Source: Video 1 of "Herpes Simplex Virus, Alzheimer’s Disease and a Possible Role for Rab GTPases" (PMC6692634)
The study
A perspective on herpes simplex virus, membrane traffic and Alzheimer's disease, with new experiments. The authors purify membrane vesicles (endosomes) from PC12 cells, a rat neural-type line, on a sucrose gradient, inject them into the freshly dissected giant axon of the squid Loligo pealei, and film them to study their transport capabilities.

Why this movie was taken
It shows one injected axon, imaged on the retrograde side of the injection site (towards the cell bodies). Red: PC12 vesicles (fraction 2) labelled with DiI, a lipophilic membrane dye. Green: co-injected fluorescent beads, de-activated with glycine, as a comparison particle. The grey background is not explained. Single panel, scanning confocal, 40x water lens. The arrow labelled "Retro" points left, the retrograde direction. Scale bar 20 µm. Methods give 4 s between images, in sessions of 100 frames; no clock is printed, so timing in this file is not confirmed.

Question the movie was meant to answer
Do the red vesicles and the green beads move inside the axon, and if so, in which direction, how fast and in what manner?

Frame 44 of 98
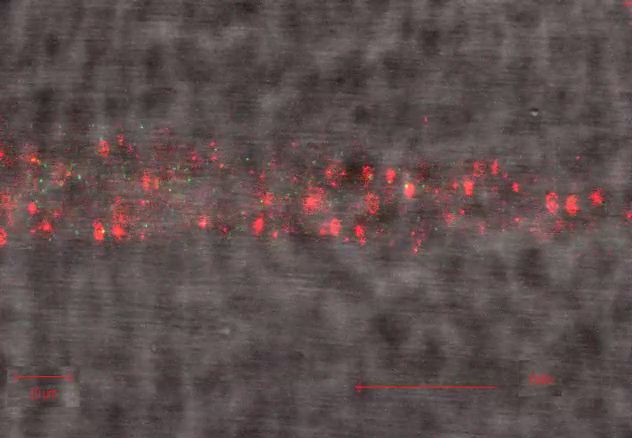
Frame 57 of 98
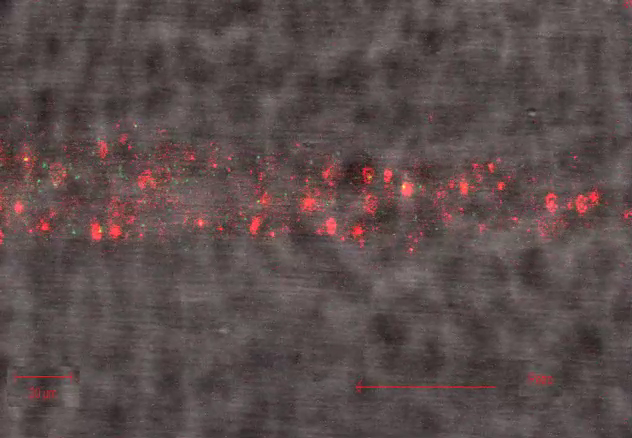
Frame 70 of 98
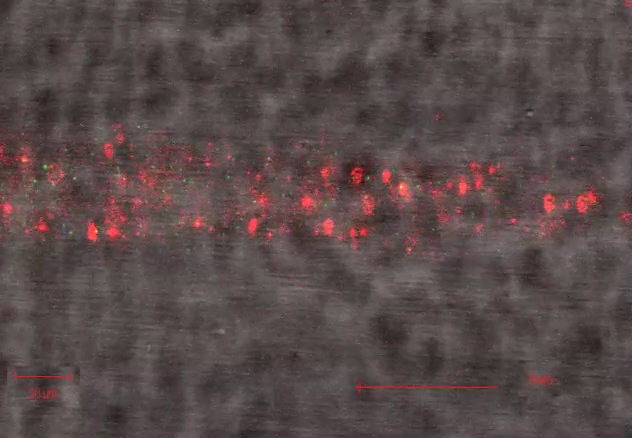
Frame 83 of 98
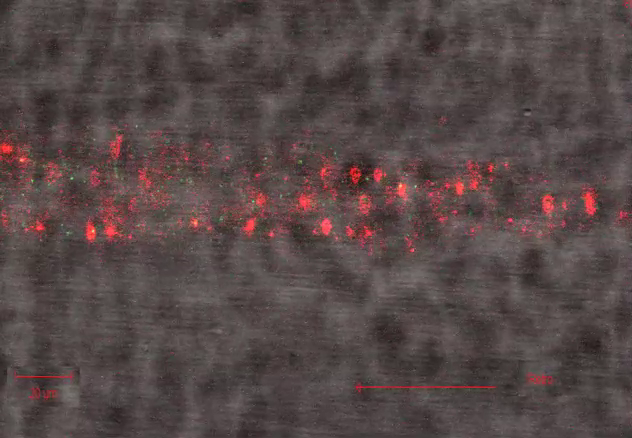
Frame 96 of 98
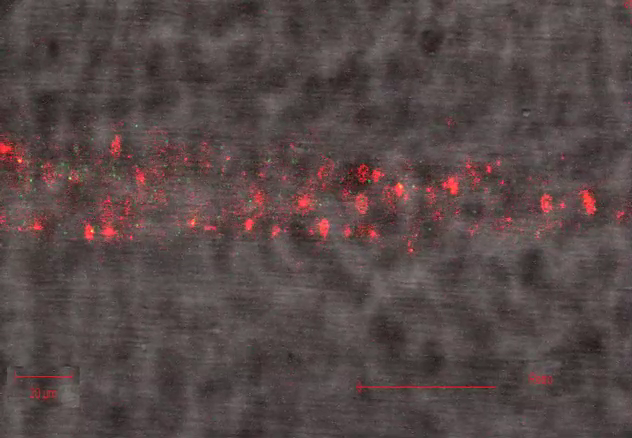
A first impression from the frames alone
The same body twice goes retrograde and returns to nearly the same place next to a bead. Seen: the body makes a rapid retrograde step and returns (about frames 44-49), later creeps retrograde and is displaced for many frames, then jumps about 3 µm anterograde (about frames 86-89), ending near the bead and neighbour it had left. The bead hardly moves. Inference: returning to a home position suggests a compliant tether with a rest point, or a microtubule segment bounded by an obstacle, more than free bidirectional transport.

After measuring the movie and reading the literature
An endosome steps back and returns, twice
One large fluorescent membrane body in a squid axon (1 body, 2 excursions) steps backward twice and comes forward again, but whether it returns to the same place depends on which reference is taken as still, so neither a tether nor a fixed resting point is shown.

What cannot be tested comes first. No drug, ATP, optical-trap or fast-imaging test exists for this body, and the one test available here, whether it returns more closely than a bounded random walk, changes its answer with the reference chosen. The case is one body and two excursions in one movie.

The excursions themselves are real. A hollow DiI-labelled body drifts with its surroundings for forty frames, steps retrograde by 12 px (about 4 µm) in frames 44-46 and comes back by 49. From 64 to 68 it moves retrograde again, stays there for 20 frames, and jumps about 3 µm anterograde at 87→88. Two ways of locating it agree to 0.16 px, and stationary bodies do not share the steps. That it is one body across the one-frame jump is inferred from similar signal.

Did it return to the same place? Against the median of six drifting bodies, no: rests lie at 0, 3.0, 5.8 and 8.8 px, about 1 µm further anterograde each time, and the second displaced position is near the starting one. Against the picture edge, the first return is exact and both displaced positions coincide (-14.0 and -14.1 px), while the second return is 1.3 µm short. Against the bead, returns miss by 1.2 and 3.7 px. The bead is itself nearly still in the lab frame and slips anterograde through the axoplasm. Bounded walks match these returns in 0.2% to 16% of runs over nine frames, and the events were picked after being seen.

The mechanics are mixed. The first return overshoots and then relaxes; a passive spring would not overshoot, but relaxation suggests some compliance. The long hold shows no creep back in the axoplasm frame, though relative to the bead it drifts slowly. The last jump is unresolved at 4 s. Step speeds of at least 0.7-0.8 µm/s are within motor range. Ordinary two-way motion with pauses is favoured at 55%; two preferred sites or a bounded track 20%, a tether 15%.

It does not repeat: S2 does not show this body, and 0 of 8 S3 candidates survived inspection. The source paper does not report it in text, figures or supplement. Reversals in reconstituted vesicles (PMC10662051), reversals at microtubule ends (PMC7873188) and recoil of deliberately tethered axonal endosomes (PMC4674899) are known. What is left is one instance with an unusually large cargo.

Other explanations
1. Bounded track or two preferred sites, in a structure that does not drift with the axoplasm (about 20%). For: in the lab frame the body rests at -2.5 and -2.6 and is displaced to -14.0 and -14.1 px; the bead is also nearly lab-still after frame 48. Against: it drifted with the axoplasm before frame 40, overshot to +5, and ended at -6.5; no track is visible.
2. Compliant tether with recoil (about 15%). For: jump 87→88 within one interval; relaxation after frame 49. Against: a passive overdamped spring cannot overshoot its rest point (established physics); no creep back during the hold. Motor return followed by tether relaxation is not excluded.
3. Local axoplasm strain or drag (about 6%). For: bead and body share anterograde slip; right neighbour shifts. Against: bead and left neighbour do not share the steps.
4. Imaging or identity artefact (about 4%). For: one-frame jump, wider shape afterwards, faint red left at the vacated place in 88-89. Against: similar signal; multi-frame paths at 44-50 and 64-68; no global discontinuity.

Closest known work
Nearest: PMC4674899 (passages opened): axonal endosomes on a laser-induced elastic tether stall, then recoil along the microtubule when dyneins detach, sometimes followed by anterograde reversal. Same: retrograde displacement then backward jump. Differs: tether was induced and kinetics resolved; here neither.
PMC10662051 (passages opened): reconstituted vesicles with dynein and kinesin-3 show runs, pauses and reversals without regulators. Same: runs, pause, reversal. Differs: in vitro, small, defined motors.
PMC7873188 (passages opened): synaptic vesicle precursors pause and sometimes reverse at microtubule ends in C. elegans; the authors argue that a tug-of-war contributes little there. Same: reversals at fixed axial sites. Differs: many vesicles and identified sites; here one body, no site identified. This also weakens an automatic tug-of-war reading.
PMC6692634 (source, opened).
Left as new: only this one instance, of a very large injected cargo in a squid axon stepping back and returning twice; no new mechanism.

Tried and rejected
My earlier draft called the home position 'not supported' from the axoplasm, bead and left-neighbour frames; testing all nine frames showed lab and body-318 frames against that, so the verdict is now 'cannot tell'. Stage jump or splice: rejected. Overshoot as neighbour contamination: rejected by two-Gaussian fit. First bead tracker failed under red overlap; the replacement is unreliable at frames 26-29. Companion track C swapped objects and body A's flips at 65-68 look like two pieces; unused. S3 automated candidates rejected after inspection. First scale-bar rows were wrong; corrected.

